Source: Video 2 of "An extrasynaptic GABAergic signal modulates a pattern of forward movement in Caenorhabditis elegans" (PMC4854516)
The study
The authors ask how GABAergic head motor neurons called RME, which innervate head muscles, take part in undulatory forward movement of the nematode C. elegans. They use laser ablation, mutants, calcium imaging and optogenetics.

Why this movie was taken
It is an example from the ablation experiments, to be compared with an intact wild-type animal filmed in a separate movie. One wild-type worm, in which the dorsal and ventral RME neurons (RMED and RMEV) have been killed by laser, moves freely on an agar plate. In the methods, ablations are done in L1-L2 larvae, and well-fed adults are filmed on agar without food. Infrared light from an LED ring makes the worm bright on a dark background; no fluorescent marker is shown. The plate sits on a moving stage of a single-worm tracker, so position in the frame may not equal position on the plate. The caption gives the heading at the start as lower left. Camera rate is 30 Hz with every sixth frame saved according to the methods; the playback timing and scale are not given. Single panel, no clock.

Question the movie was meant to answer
How does a worm without RMED and RMEV move, and how far does its head bend from side to side during forward movement?

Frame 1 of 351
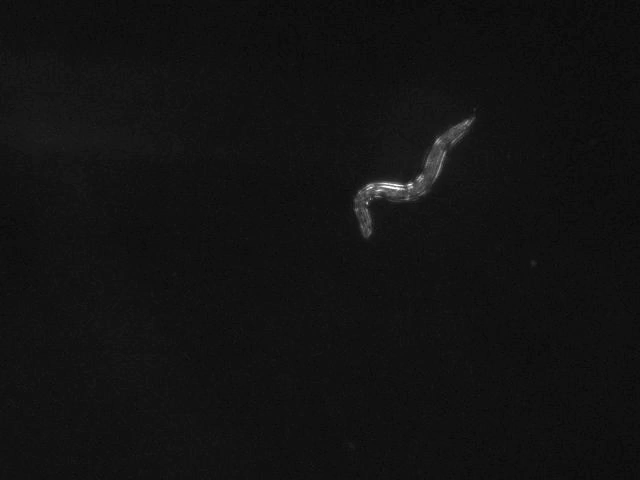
An adult C. elegans crawls on its side, so each bend in view comes from muscle shortening on its dorsal or ventral side while the opposite muscle lengthens. In forward crawling, head bends alternate and travel tailward as a wave, and the body pushes against the agar surface to gain thrust. Cholinergic motor neurons, including the SMDs in the head, excite the muscles. The GABAergic RMEs act as a brake: from other work, RMED and RMEV send processes around the nerve ring to muscles on the opposite side, and losing RMEs exaggerates head bending. With RMED and RMEV killed in the larva, this movie probes whether head swings lose their limit while the body wave, driven by intact cord motor neurons, still propels the animal.

The worm now holds an S-shaped posture of alternating bends, which fits a working body wave, though one frame cannot show it travelling. The blunt head leads, consistent with the stated heading, and the tapered tail trails. The sharpest bend lies just behind the head, turning the front of the body by roughly a right angle, whereas the bends nearer the tail are shallower. That fits weakened restraint on head muscles, but a steering bend or the end of a reversal could look the same, so repeated swings must decide.

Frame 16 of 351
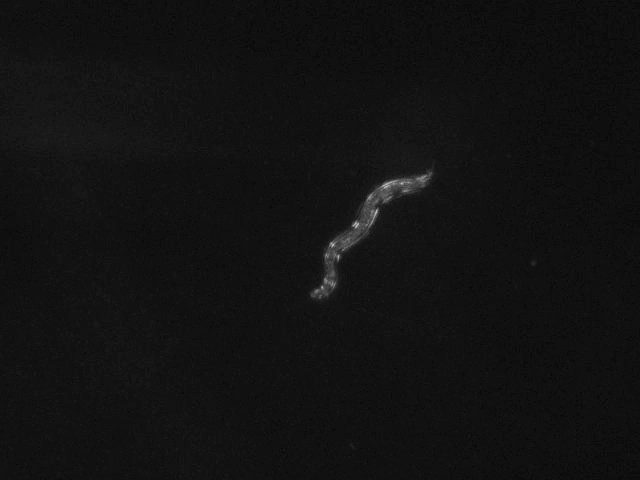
The worm runs steady forward crawling, with head muscles on the two sides alternating and the body wave carrying each bend tailward. The right-angle bend behind the head at the start passes to the rear of the body and stays nearly fixed on the agar as the animal slides through it, so the wave gives thrust with little slip. This implies that the cord circuit and body muscles still work after ablation.

Meanwhile the head curls sharply to one side, then the other, and begins curling to the first again: about one cycle, roughly 2.5 s if frames are 0.2 s apart. Deep bends on both sides make the opening posture unlikely to be just a steering turn or the end of a reversal. The latest bends are shallower by the time they reach the anterior body, so the excess sits mainly in the head. That fits lost RMED/RMEV inhibition, probably leaving SMD excitation less restrained, but the wild-type comparison must show how much is abnormal.

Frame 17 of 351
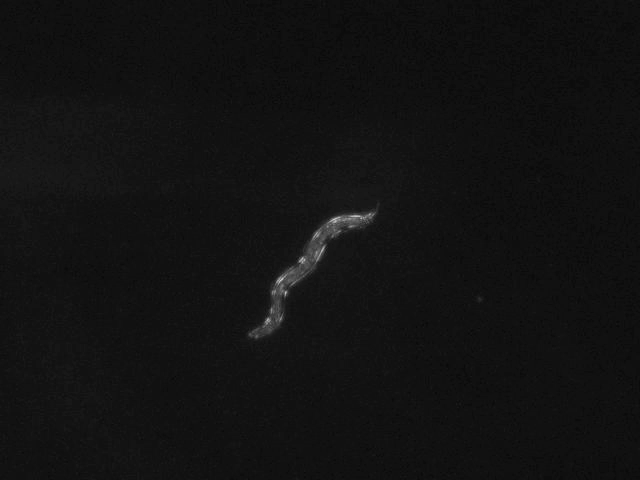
The worm keeps crawling forward, and the newest head bend starts its passage into the neck. Measured against a speck on the agar, most of the apparent jump is the stage recentring; the real advance is small, with the nose moving about one twentieth of a body length. The bend just behind the head stays almost in place on the agar while more of the head emerges ahead of it, so the animal is sliding through its own bend, as in the previous note. The mid-body bends are similarly anchored.

The head is slightly less hooked, with its tip now pointing more along the direction of travel. The muscles that made the curl are probably starting to relax, perhaps as opposing muscles begin to contract. So even without RMED and RMEV, the curl seems to begin ending, which could reflect surviving head-circuit rhythm or stretch feedback. One small change cannot separate this from a brief wobble.

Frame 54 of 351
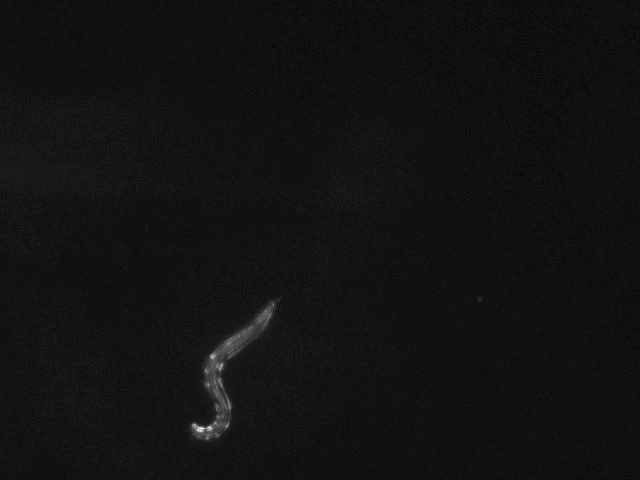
The head circuit still reverses its bends without RMED and RMEV, but lets them run deep. The softening seen last time was only a wobble: within two frames the nose hooks again, past a right angle to the neck, and only then straightens and swings to the opposite side. The head completes about two cycles, some 18 frames each (roughly 3.7 s at 0.2 s per frame), slower than my earlier 2.5 s estimate. The last swing curls the nose well past a right angle to the neck. So RMED and RMEV are not needed for rhythm; their loss probably prolongs SMD-driven contraction, since in other work RME GABA also restrains the SMDs.

The worm advances about half to two-thirds of a body length with the stage still. A deep neck bend stays anchored on the agar while the body slides through it, and the anterior body now follows a new heading, so a large head swing has become a turn. The rear half stays nearly straight, showing the bends fading tailward, though some fading occurs in intact worms too.

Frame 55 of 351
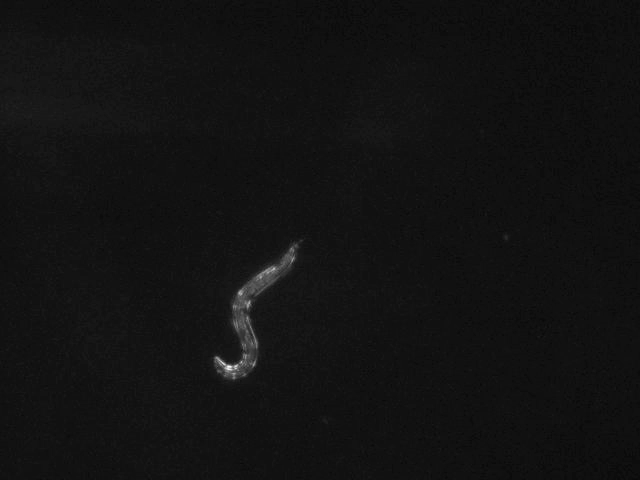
The head muscles on the inner side of the curl are still driving the bend deeper, even though the nose was already past a right angle to the neck. Measured against a speck on the agar, most of the shift is the stage moving; the worm itself slides forward by only about one twenty-fifth of a body length. Its nose advances and turns further back toward the body, while the neck and mid-body bends stay put on the agar. So the new curl comes from the head, probably through SMD excitation continuing without RMED and RMEV to cut it short. A single step cannot separate that from an ordinary deep steering bend.

The tail follows the body's track with no sign of reversal, so forward drive continues during the curl. A shallow bend is now clearer near the tail, so my "nearly straight" rear half was too strong: the wave is weaker there, not lost.

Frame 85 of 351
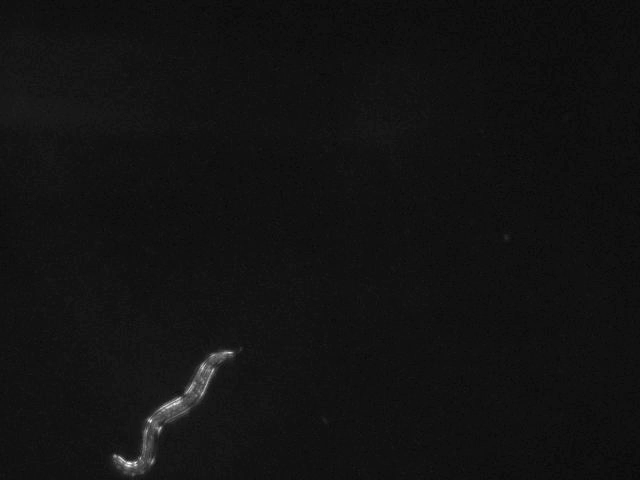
The head circuit ends the deep curl quickly: within five frames (about 1 s at 0.2 s per frame) the nose uncurls and flexes to the opposite side. The worm crawls on without reversing, so the curl was one stroke of the rhythm rather than the start of a sustained turn. Head muscles then complete about two cycles of some 15 frames (3 s) each, and the worm ends in another curl past a right angle. Prompt switching weakens my suggestion that ablation prolongs SMD drive; an excess of bend depth fits better.

After the first curl, the swings run about equally deep to the two sides, each reaching roughly 100-135°. Nothing here therefore suggests that SMD drive or head muscle tone differs between dorsal and ventral sides, though I cannot tell which side is which.

Cord motor neurons probably carry each bend tailward. The first curl opens into a shallower body bend that stays nearly fixed on the agar until the tail passes it, as the worm advances about two-thirds of a body length.

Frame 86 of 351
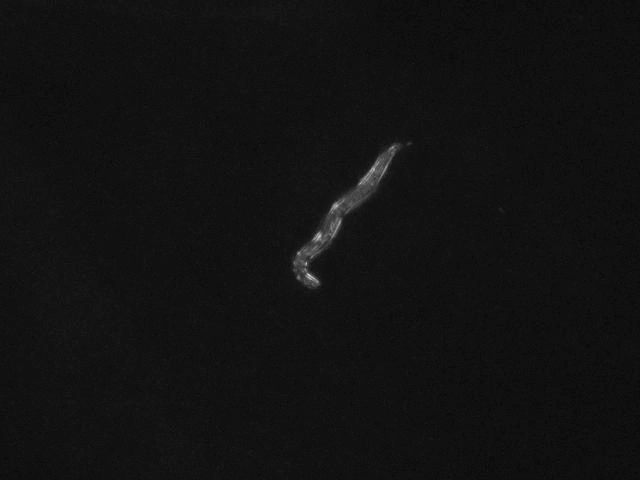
The head motor circuit has handed its drive to the opposite muscles: the nose, curled past a right angle on one side, is now curled about as deeply on the other. RMED and RMEV are therefore not needed to alternate the muscles, and excess depth can occur on both sides. SMDs probably excite the newly shortened muscles, with too little RME GABA to limit the bend.

Against an agar speck, the tail advances about a tenth of a body length, roughly four times its usual step, so the worm kept crawling forward while the stage recentred and nothing suggests a reversal. The bends along the body are only about 20° each, so the excess remains in the head.

A similar head switch earlier took about five frames. The extra advance means that several frames' worth of crawling went unrecorded here, so I would not read faster muscle switching from this one-frame change.

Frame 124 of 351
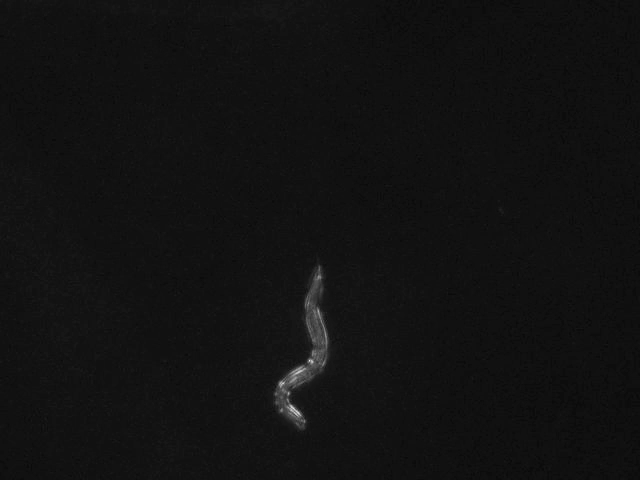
The head circuit keeps alternating without RMED and RMEV, and one of its deep curls becomes a change of course. The curl from last time stays nearly fixed on the agar, and the body slides through it until the tail passes. It opens as it goes, yet still turns the body axis by about 40-45°. The stage is still, so the roughly three-quarter body-length advance is real. Cord circuits thus propel the worm along whatever path the head sets, with no sign of reversal.

The nose swings to each side in about two cycles of roughly 19 frames (3.8 s at 0.2 s per frame), again switching sides within about six frames. This supports excess depth rather than a failure to switch.

My claim that the excess sits mainly in the head needs softening: the latest neck bend remains near 70° as it enters the anterior body, while the one before it nearly flattened. Cord motor neurons or stretch feedback probably pass on some head bends more strongly than others, though intact worms may vary too.

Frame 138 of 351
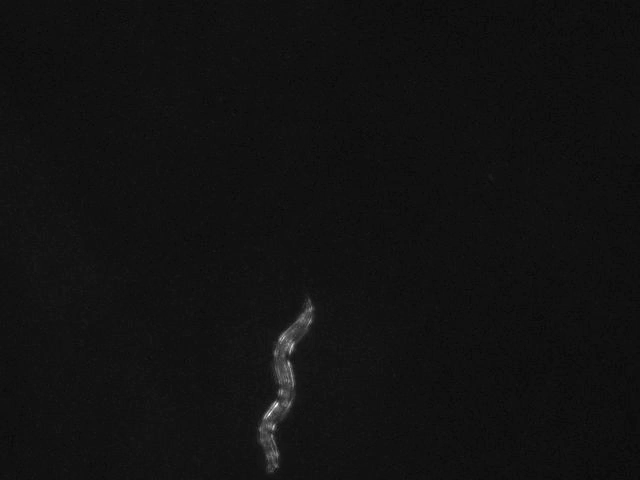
The head circuit alternates again, and because the deep curl to one side is followed by bending to the other, the worm keeps a straight course instead of turning. Within about five frames the nose swings from one flexion into an opposite curl past a right angle, then flexes back less deeply and is already uncurling. That is one cycle in roughly 12 frames (2.4 s at 0.2 s per frame), shorter than the last cycles, so the swing rate varies without RMED and RMEV.

Against an agar speck, the worm advances about a third of a body length. The former neck bend stays almost fixed while the body slides through it, and ends up in the rear third still well bent. The past-right-angle head curl opens to roughly 60° by mid-body, similar to its neighbours. Cord motor neurons and body mechanics thus probably even out the wave, consistent with weakened restraint mainly on head muscles.

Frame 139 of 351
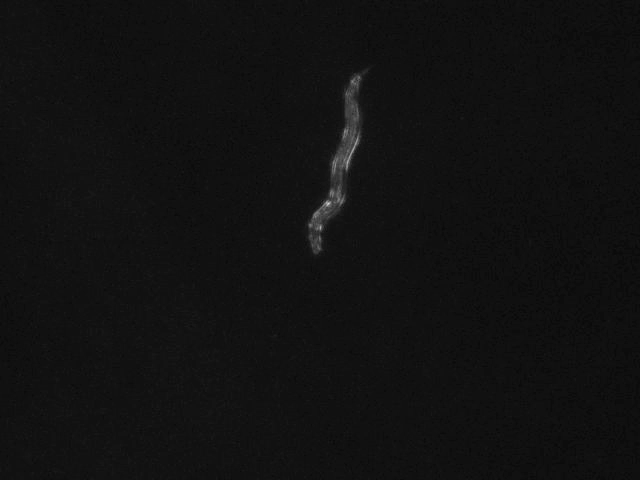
The head muscles still bend the front of the worm, but little of that bending is now carried into the mid-body. The head bend is about 50° and the neck bend, to the opposite side, about 35°; they sit close together in the front third, whereas the mid-body bends have flattened to about 15-30°. The last note's even wave was therefore only one phase. The cord circuit and body mechanics probably relax head bends by varying amounts, and weakened restraint on head muscles after RMED and RMEV loss would add to the contrast.

The change is too large for one small forward step. The body bends best match the previous ones carried about a fifth of a body length tailward, with newer head strokes following them, so most of a head cycle probably went unrecorded while the stage recentred, as I suspected earlier. A brief reversal fits the body shape less well. Without an agar speck to match, I cannot measure the real advance or infer a rate of muscle switching here.

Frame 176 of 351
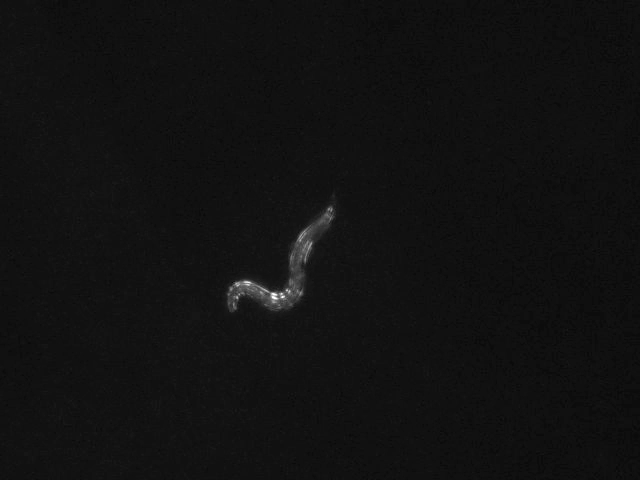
The head circuit keeps its rhythm without RMED and RMEV, and its deepest stroke now redirects the worm. The nose flexes alternately to both sides for about two cycles of roughly 18 frames (3.6 s at 0.2 s per frame). Midway, the head lies nearly straight ahead of the neck bend, then curls well past a right angle within seven frames. It straightens and curls deeply the other way, so switching works but the bends are deep, probably because too little GABA opposes SMD excitation.

The large curl stays almost fixed on the agar as the neck slides into it, and it is still about a right angle in the anterior body. The last note's small carry-over was therefore one phase too. An earlier neck bend opens from about 80° to roughly 40° as it reaches the rear, so cord circuits and body mechanics still flatten bends tailward. The tail advances about two-thirds of a body length along the body's path, without reversal.

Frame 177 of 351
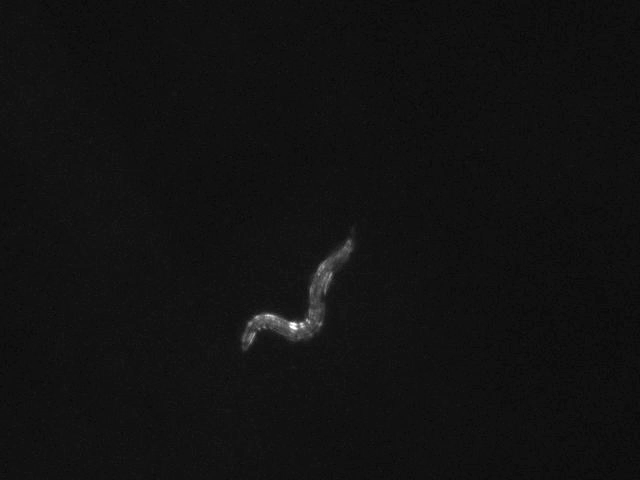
The head muscles that made the latest deep curl are probably beginning to relax, so the head circuit seems to be ending this stroke even without RMED and RMEV. The nose has swung outward, opening the bend between neck and head from roughly 120° to about 100°, and it now points more nearly along the worm's course. Stretch feedback or falling SMD drive could do this, and one step cannot separate them. It is also too early to say that the opposite muscles have taken over.

The body bends keep nearly the same shape and spacing, so the nose's advance of about one twentieth of a body length relative to them comes mostly from the head straightening plus slight forward sliding. Most of the shared displacement is probably the stage recentring, though no agar speck confirms it. The right-angle anterior bend stays deep, so the large earlier head curl still shapes the body wave.

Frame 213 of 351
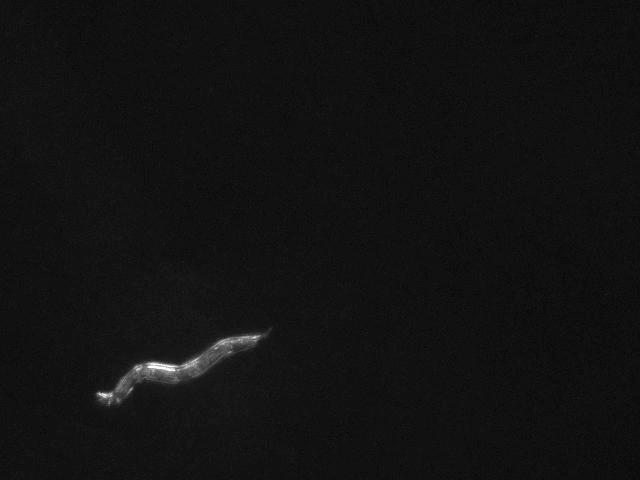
The head circuit ended the stroke that was softening last time: within six frames the nose has flexed to the opposite side, so that change was a true switch rather than a wobble. It then alternates for about two cycles of some 15-16 frames each (roughly 3.1 s at 0.2 s per frame), so the rhythm runs steadily here without RMED and RMEV.

The strokes deepen from about 80° to about 100°, and then to roughly 115-125° on each side, before the last one begins at about 60°. Depth thus varies more than timing. Because bends to the two sides roughly offset each other, the worm holds a straighter course. Too little RME GABA probably loosens the limit on SMD-driven bending without fixing its depth.

The earlier right-angle bend stays nearly in place until the tail passes it, completing the turn as the worm advances about two-thirds of a body length without reversal. The rear body is briefly almost straight, again suggesting that cord circuits and body mechanics flatten head bends tailward.

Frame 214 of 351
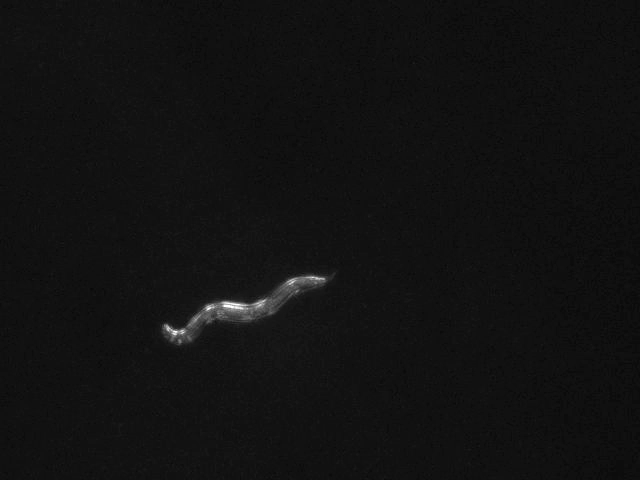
The head muscles on the inner side of the latest bend are still shortening, so the stroke at the end of the last note was not yet at its full depth. The nose swings further to the same side, taking the head-neck bend from roughly 75° to about a right angle. The previous frame's moderate bend was therefore partly a matter of phase, and even on this straighter course the swings can run deep. SMD excitation probably continues with little RMED/RMEV inhibition to oppose it, although one step cannot show where the bend would stop in an intact worm.

Behind the head, the body bends keep their shape and spacing. Relative to them the tail advances only about one thirtieth of a body length, which fits the worm sliding forward through its own bends. The large shared shift is probably the stage recentring, though no agar speck confirms it. The extra bending is thus confined to the head, with no sign of reversal.

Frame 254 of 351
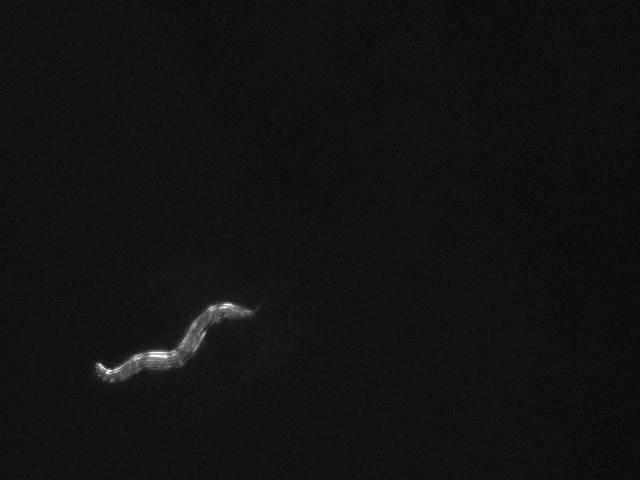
The worm briefly backs up, the first reversal with clear evidence, then resumes forward crawling on a slightly shifted path. The first curl unwinds within seven frames; about six frames later the nose has withdrawn to where its neck bend had been and the tail pokes further back, while the mid-body bends stay fixed. That is roughly a tenth to an eighth of a body length, in about 1 s at 0.2 s per frame. From other work, AVA and A-type motor neurons drive such reversals (PMC5780044). Intact worms off food also make them, so I would not blame the ablation.

The head then flexes to the opposite side and deepens to slightly past a right angle as the worm pushes forward again. The backing stretches the first head cycle to about 24 frames, whereas the next takes about 17. Another bend slightly past a right angle follows to the first side and keeps the course nearly unchanged. It opens to about 50-60° by mid-body, so the rear again follows a flatter wave. Net advance is only about 0.4 body length, partly because of the backing.

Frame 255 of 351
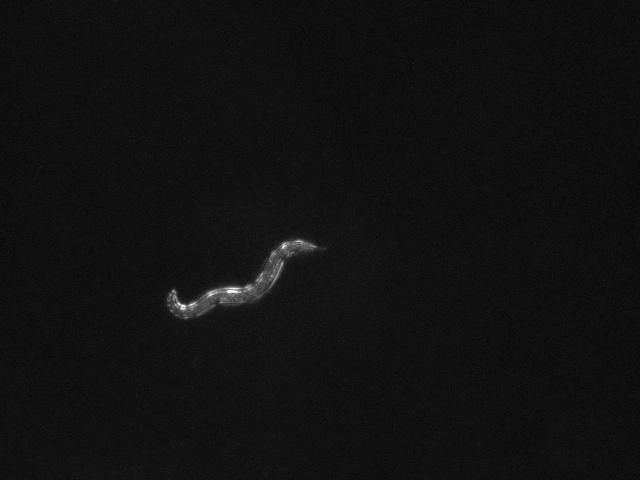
The head muscles on the inner side of the current bend are still shortening, so the near-right-angle bend in the last note was this stroke caught before its full depth. The nose turns further to the same side, taking the head-neck bend to about 130°, with the nose now pointing across the line of travel and slightly back. SMD excitation probably continues with too little RMED/RMEV GABA to oppose it. A deliberate steering bend after the recent reversal could look the same, so the next swing must show whether the worm turns or compensates.

The deepening is confined to the head: the mid-body and rear bends keep nearly the same shape and spacing. Relative to them, the tail follows forward by about one-twentieth of a body length, and more of the head lies ahead of the neck bend. Forward crawling therefore continues, while most of the shared shift is probably the stage recentring.

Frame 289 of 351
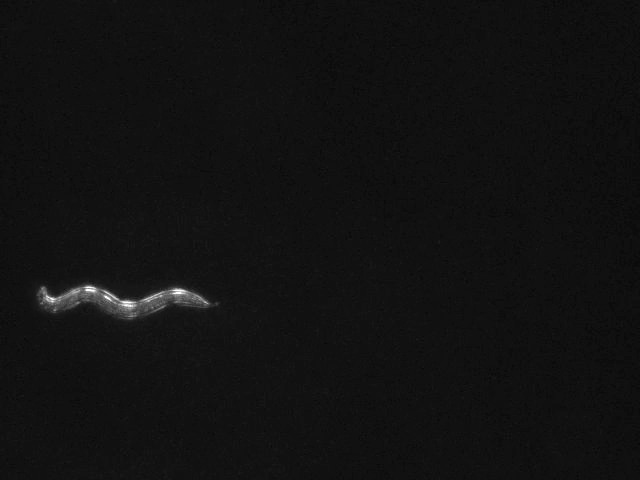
The head circuit answers the deep steering-like curl with an opposite one, so the worm compensates rather than making a sharp turn. By six frames the nose has already flexed to the other side, and it then bends well past a right angle there. The next bend to the first side pauses at about 70°, then deepens to about 140° within four frames; the stroke after it reaches about 120° to the other side, and the last is near a right angle. Two cycles take about 34 frames (3.4 s each at 0.2 s per frame). Without RMED and RMEV, alternation persists while strokes to both sides run deep, probably because SMD excitation is loosely limited. Slight imbalance shifts the course by only about 25°.

The tail advances steadily, about 0.6 body length in all, with no reversal. The original curl opens to about 60° in the body and nearly flattens at the rear. The bends slip backward only slightly, so cord-driven muscles still gain good thrust, and the final body wave is fairly even, at about 35-50° per bend.

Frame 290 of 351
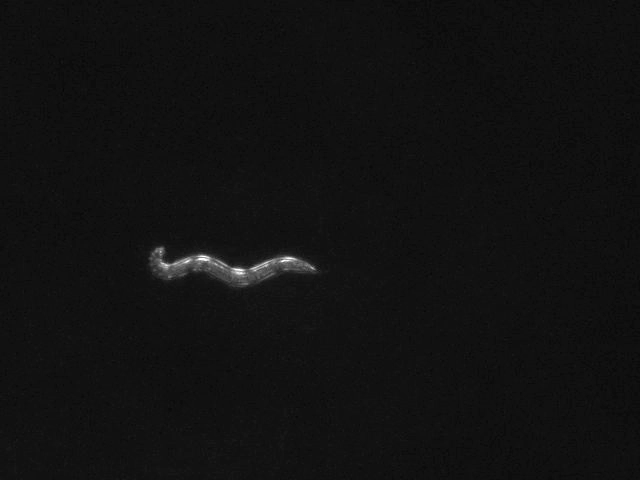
The head muscles on the inner side of the current bend are still shortening, so the head circuit had not finished this stroke in the last note. The nose curls further to the same side, taking the head-neck bend from roughly a right angle to about 140°, so it now points partly back toward the tail. SMD excitation probably continues with too little RMED/RMEV GABA to limit it. An intact worm can also curl this far when it begins a sharp turn, so the next swing must show whether this stroke is cancelled like the earlier ones.

Only the head deepens its bend: the neck, mid-body and rear bends keep nearly the same depth and spacing. Relative to them the tail moves forward about one-thirtieth of a body length and more of the head emerges, so the cord circuit is still driving forward crawling, without reversal. The large shared shift is probably the stage recentring.

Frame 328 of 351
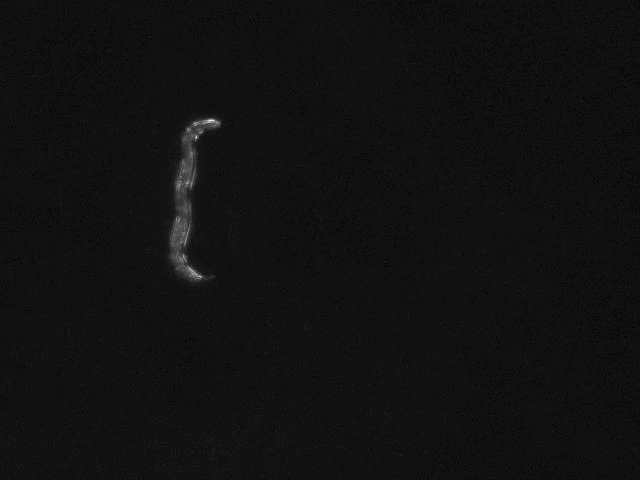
The worm turns sharply because the latest curl deepens into a fold that the following head stroke, though deep itself, does not cancel, answering the last note's question. Within six frames the inner head muscles hook the nose fully back toward the tail. By frame 303 the nose has flexed about 120° the other way while the neck stays folded by about 145-150°, so the head oscillator still switches. It completes roughly two cycles of 19 and then 13 frames (3.8 and 2.6 s at 0.2 s per frame), ending near a right angle.

The fold stays nearly fixed on the agar and opens to roughly 110° as the body slides through it, redirecting the worm by about 90°, the largest turn so far. Unrestrained SMD excitation probably deepens the curl, but intact worms also make steep turns. No reversal precedes it, unlike many omega turns in other work. The tail advances about 0.6 body length, slowing midway and then speeding up, while the mid-body ends almost straight, so cord circuits and body mechanics again flatten the bends.

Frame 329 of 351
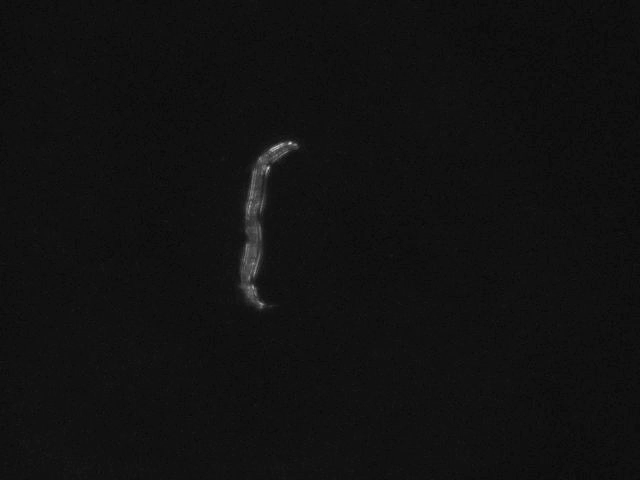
The head muscles that made the latest near-right-angle bend are probably beginning to relax, so the head circuit seems to be ending this stroke at moderate depth rather than deepening it into another hook like the one behind the sharp turn. The bend between head and neck opens to roughly 55-60° as the nose swings outward, although the very tip still dips toward the inner side, so the opposite muscles have not clearly taken over. Falling SMD drive, stretch feedback or the surviving RMEL/RMER cells could contribute. This again suggests that losing RMED and RMEV permits deep bends without imposing them on every stroke.

The mid-body stays almost straight, and more of the head lies ahead of the neck bend while less of the tail lies behind the rear bend. The worm is thus sliding forward by about one-fortieth of a body length, with no sign of reversal. The large shared shift is probably the stage recentring.

